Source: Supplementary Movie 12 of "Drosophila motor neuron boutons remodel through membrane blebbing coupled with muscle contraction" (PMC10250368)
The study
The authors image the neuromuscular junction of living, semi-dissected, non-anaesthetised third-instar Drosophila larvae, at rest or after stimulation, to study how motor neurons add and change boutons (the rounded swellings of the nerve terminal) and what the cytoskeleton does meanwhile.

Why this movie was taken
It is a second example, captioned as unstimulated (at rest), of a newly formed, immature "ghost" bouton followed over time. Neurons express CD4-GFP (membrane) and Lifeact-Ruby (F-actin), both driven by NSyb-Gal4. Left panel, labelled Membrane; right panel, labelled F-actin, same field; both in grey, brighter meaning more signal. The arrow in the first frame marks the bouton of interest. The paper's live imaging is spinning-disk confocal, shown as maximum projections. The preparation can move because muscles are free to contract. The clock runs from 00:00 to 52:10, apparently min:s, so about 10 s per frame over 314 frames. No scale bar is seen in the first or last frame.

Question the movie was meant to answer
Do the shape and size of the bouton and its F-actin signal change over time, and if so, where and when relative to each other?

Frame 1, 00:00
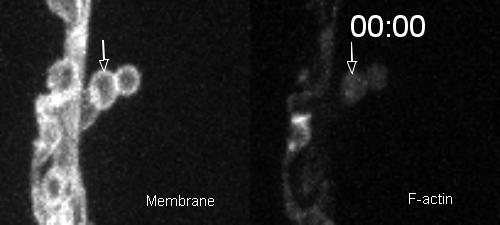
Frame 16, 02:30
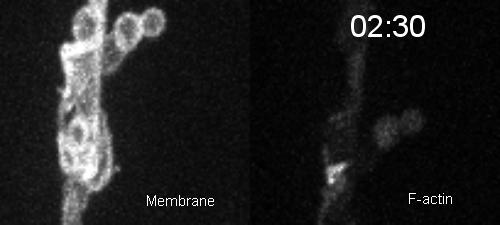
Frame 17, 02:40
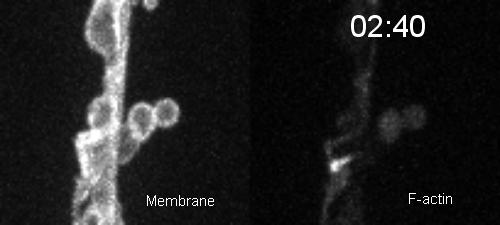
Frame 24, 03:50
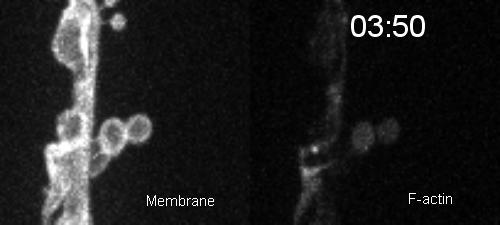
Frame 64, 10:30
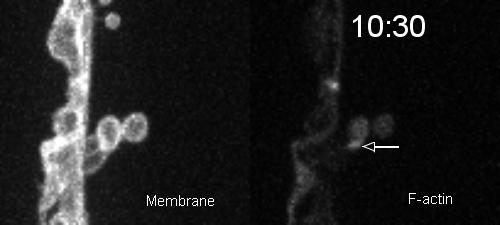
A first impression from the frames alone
The middle bouton of a chain deflates selectively for 50 minutes and reverses size order with its partner. Seen: the arrowed bouton starts larger and oval and ends small and round. Its projected area falls by roughly 65% by the notes' measurement, while the distal partner keeps its area within about 5-10%. Loss is fastest at about 04:00-05:30 and again near 50:30, with slow loss between. Established: connected compartments under equal membrane tension should pass contents from the smaller to the larger (Laplace pressure). Inference: here loss began while this bouton was the larger, so passive pressure equalisation with the partner does not explain the onset. The partner's possible gain is too small to hold the lost volume. Contents therefore probably return toward the arbor, or water is lost. It resembles a very slow bleb retraction.

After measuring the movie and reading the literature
One nerve bouton shrinks beside a steadier neighbour
In a resting fly nerve ending, one new swelling lost about 70% of its projected area over 52 minutes while the swelling attached to its tip lost about 16%; the authors already report this shrinkage, and where the contents went is not shown.

What cannot be tested comes first: there is no z-stack, no tracer and no myosin label for this bouton, so volume, direction of flow and force are inferences. What is seen is one bouton in one movie.

Ghost boutons are young swellings of the motor nerve ending that may mature or be lost. Here two sit in a chain, and the reader's central observation holds. The arrowed bouton falls from about 598 to 180 px2, a 70% loss, while the partner beyond it falls from 394 to 332, or 16%. They exchange size order at about 20-25 min. The free-edge radius and the Lifeact outline agree. Both axes shorten, so tilt is a poor explanation. Loss is fast to about 9 min (22-28 px2/min), then about 5 px2/min; the step near 50:30 rests on six frames.

The partner never swells, so it was not the sink for the lost volume; the reader is right on that. But the argument leaves drainage into the far larger arbor open, and equal tension was never measured. Pure water loss is disfavoured: lumen Lifeact ends where it began instead of rising over fivefold, though it climbs by half in between. Ring brightness stays level, so membrane label leaves with size. The arbor-side compartment brightens while the trunk does not, which favours return toward the parent. Against this, the partner's Lifeact doubles without growth.

Shrinkage recurs in 2 of 4 other movies opened: Movie 11 loses 26% and Movie 17 shrinks by eye with myosin II at its poles. Movies 8 and 9 show none by eye. Movie 11 differs in content: total membrane signal is kept and Lifeact rises fourfold. Partner sparing was testable only here, 1 of 1.

I considered whether shrinkage leads actin. Here 16% of area goes before the base signal rises, but the strand to the arbor brightens by 4-6 min, and in Movie 11 Lifeact climbs before area falls. That is 1 of 2, so I do not keep it.

The paper already has the main fact. Supplementary Fig. 8c,e shows this bouton, and its legend calls it shrinkage with actin accumulation; the text treats them as concomitant. Elsewhere it links shrinkage to myosin II. Detached ghost boutons were earlier seen to get smaller and vanish, and bleb models pair cortex pull with membrane removal. What remains is the measured partner comparison, the two speeds and the reversal, on a clock that disagrees with the figure (52:10 against 59:50). Interest is low to modest.

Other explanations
(1) Passive Laplace transfer into the partner at equal tension: 5%. Against: loss began while this bouton was the larger, and the partner did not gain area. For: after ~22 min the size order permits it and partner Lifeact rises, yet it did not grow. Equal tension untested. (2) Tension- or Laplace-driven drainage into the large arbor, partner spared by a narrow neck: about 25%; not excluded by the reader's argument, which tests only the partner as sink. It shares the destination of the best reading and differs in force. Neck patency was not measurable. (3) Water loss: 7%. Against: no lasting Lifeact concentration, membrane not slack. For: transient rise 51 to 75. (4) Rotation, flattening or focus: 5%. Against: both axes and the Lifeact outline shrink, trunk steady. For: no z data and the field jumps in the first minutes. (5) Degeneration or engulfment: 3%; it stays round, bright and attached, but muscle and glia are unlabelled.

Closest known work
Nearest: PMC10250368 (source, opened): same bouton, same shrinkage with actin; no size numbers or partner comparison found. PMC2724735 (Fuentes-Medel 2009, opened): detached ghost boutons 'simply became smaller and disappeared'; differs as those are detached and imaged hourly. PMC4632591 (Woolley 2015, opened): model needing cortex retraction plus membrane shrinkage for bleb retraction in 1-2 min; differs in system and speed. PMC3989058 (opened, passages): contraction of the new cortex can drive bleb retraction. PMC6709223 (opened, passages): new bouton growth; no retraction in them. Left as new: only the quantified partner comparison, the two-speed time course and the size reversal, in one bouton.

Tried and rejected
First tracer clipped the oval tip and swapped boutons after frame 268; replaced by a check. Neck minimum was dominated by the rings and cannot show whether the neck is open. Lifeact mass balance from max projections not trusted. Lifeact drop at about 44.5 min coincides with a field jump (frames 268-269), not interpreted. Movie 17 threshold area unusable as its cytosolic label dims. 'Shrinkage precedes actin' demoted: here the base signal is flat (50-53) for 6 min while 16% of area (about a quarter of the estimated volume loss) goes, but the strand brightens at 4-6 min, before or with the steepest loss, bright F-actin lies on the arbor side from frame 1, earlier events are unrecorded, and in Movie 11 mean Lifeact rises about 45% before area falls. The tracer was not tested on synthetic rings. Literature searches found no paper on selective shrinkage in a bouton chain.

